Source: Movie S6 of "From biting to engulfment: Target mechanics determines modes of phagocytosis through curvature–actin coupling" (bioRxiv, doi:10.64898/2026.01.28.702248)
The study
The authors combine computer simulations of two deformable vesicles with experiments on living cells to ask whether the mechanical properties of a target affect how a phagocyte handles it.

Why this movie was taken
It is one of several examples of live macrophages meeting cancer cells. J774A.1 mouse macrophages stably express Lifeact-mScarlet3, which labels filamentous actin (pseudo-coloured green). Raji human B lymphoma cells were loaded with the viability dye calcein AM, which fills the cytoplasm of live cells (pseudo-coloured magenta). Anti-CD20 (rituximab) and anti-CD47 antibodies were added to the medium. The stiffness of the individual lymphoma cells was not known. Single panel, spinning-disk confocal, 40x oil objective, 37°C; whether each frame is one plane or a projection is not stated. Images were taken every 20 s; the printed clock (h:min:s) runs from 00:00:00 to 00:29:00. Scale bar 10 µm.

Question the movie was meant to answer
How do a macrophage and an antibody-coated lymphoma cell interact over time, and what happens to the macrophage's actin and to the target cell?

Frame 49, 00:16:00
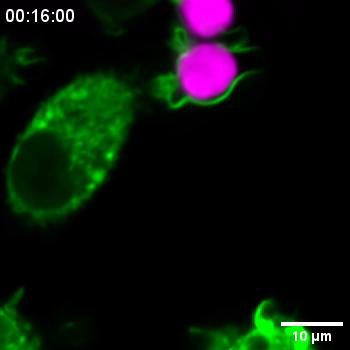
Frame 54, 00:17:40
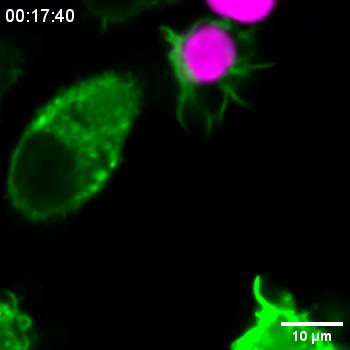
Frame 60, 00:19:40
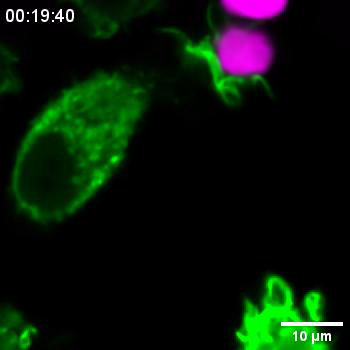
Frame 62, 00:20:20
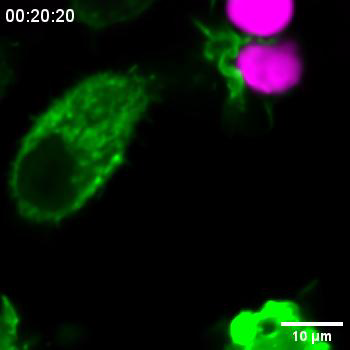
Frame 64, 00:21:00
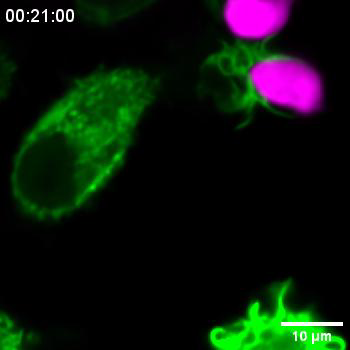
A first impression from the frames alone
The side holding most actin predicts whether the target moves out or in. The target moves outward when Lifeact is dense between it and the macrophage (around 00:19:40 and 00:27:00–00:28:40), and inward while most Lifeact lies on its outer side (00:24:20–00:25:20). The same macrophage could therefore switch between pushing and hooking its prey by relocating actin assembly. Displacements of several micrometres are large for actin at a cup. Causation is not shown: actin could simply fill space opened by a moving target, and tilting changes the apparent position too.

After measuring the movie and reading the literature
Actin side does not predict prey motion
In one macrophage–lymphoma pair, actin sits mostly on the side that fits the prey's direction averaged over 5 of 6 movements but at the start of only 2 of 6, so in this movie the imbalance looks more like a result of the prey shifting within the actin cap than a predictor of where it will go.

The claim needs four tests. Three dimensions, force and actin inhibition cannot be had from this movie. The fourth, whether actin leads motion, can be run, and it came out against the claim, at borderline strength and in one cell pair.

The macrophage holds a lymphoma cell on a faint arm tipped with a ruffling actin cap. The three moments named by the first reader are real: +8.4 and +4.8 µm outward with near-sided actin, -1.9 µm with mostly far-sided actin.

Taking every run of at least 1 µm, actin averaged over the run lies on the predicted side in 5 of 6, but at the start of the run in only 2 of 6. The longest outward run begins with far-sided actin. Asymmetry hardly correlates with coming steps (r 0.23, falling to about zero at earlier times) and correlates at about 0.5 with steps already taken. The same code finds an actin lead when one is synthesised. The lag-over-lead difference has p 0.046-0.078.

Geometry can produce this. Holding actin still and shifting only the target outline gives nearly the observed change in asymmetry per µm (0.086 against 0.105; residual r 0.11). Simulating persistence plus this slope reproduces the lag curve within its 5-95% range except at the longest lag. Seen: in f64-70 the cap stays in place while the target's outline withdraws into it. Not tested: whether the cap pushes or pulls.

Points against this reading: the cap partly travels with the target (r 0.53); near-sided actin builds up before the biggest jump; frames 1-30 show some actin-first correlation, with the target almost out of focus. The retreat that I had counted as the main counterexample is partly a shrinking optical section: its near edge moves 3.0 µm, its far edge 7.1 µm. Area change is the strongest correlate of apparent speed, so tilt keeps a 20% share.

Elsewhere the per-step rule holds in 19 of 38 (engulfment) and 7 of 12 (biting) steps. Late engulfment does pair inward motion with far-side actin, as cup closure should.

The preprint shows this cell only as an example of pushing, with stills that skip the return, and its simulations already tie near-side actin rings to pushing and tangential force to engulfment. Traction work already reports outward then inward ring force. Remaining, modest: in this one pair a 'pushed' target came back by several µm, of which about 3 µm (f70-77) is translation of both edges, before going out again.

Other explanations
1) Push/hook switch by relocating actin: onset sign 2 of 6, lead correlation near zero, 0 of 2 other movies; for it, the a rise at f55-59 before the f59-60 jump, mean sign 5 of 6 and far actin in the f74-77 return. About 7%.
2) Tilt/focus moves centroid and asymmetry together: for, dArea vs v r 0.61, dArea strongest predictor of v (t 3.97), area vs a 0.47, unequal edge motion f64-70; against, both edges translate in f70-77 and f77-88 (near edge +8.5, far +10.3 µm), a vs dArea only 0.19. About 20% as main cause, and a contributor anyway.
3) Near-side actin pushes, return is passive recoil or arm retraction: untestable without 3D or force. About 10%, and compatible with the best explanation.
4) Target motility or contact with the second Raji cell just above (f60-67): not excluded, about 3%.

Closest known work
Nearest: PMC8585483 (opened, passages): in FcR cups the ring's net force points outward before 50% engulfment and inward after, with popping release of soft targets. Same: actin position relative to the target sets force direction. Differs: bead targets with measured force; no to-and-fro of a live cell. Nothing is left as a new mechanism here; only an undescribed partial return of a 'pushed' target.
PMC3029235 (opened, passages): neutrophils push zymosan outward 1.03 µm before pulling in, antibody-coated targets 0.12 µm. Same: push then pull. Differs: no actin-side measure in passages read.
PMC13522565 (opened, passages): epithelial arms push by normal actin force, cups use tangential force. Differs: embryo epithelium, separate protrusions.
PMC12716991 (opened, passages): target tension selects trogocytosis or phagocytosis; no displacement analysis in passages read.

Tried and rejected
Cannot be run: 3D velocity, force, actin inhibition, more pairs of the pushing kind. Three thresholds, three shell widths, three axes give the same lag order in f45-88; f34-88 also. Frames 1-30 go against me in part: lead lags are positive (0.05 to 0.65), as are some lag values; the target is nearly out of plane there (area to about 4 µm²) and p for lag 0 is 0.38-1.0, so I draw nothing from them. Body drift rejected (r 0.04). No duplicate frames; about 0.5-1% of green pixels saturated. My first use of the f64-70 retreat as a clean 5.3 µm counterexample is narrowed: near edge only 3.0 µm. Arm tension untestable: arm faint and out of focus.

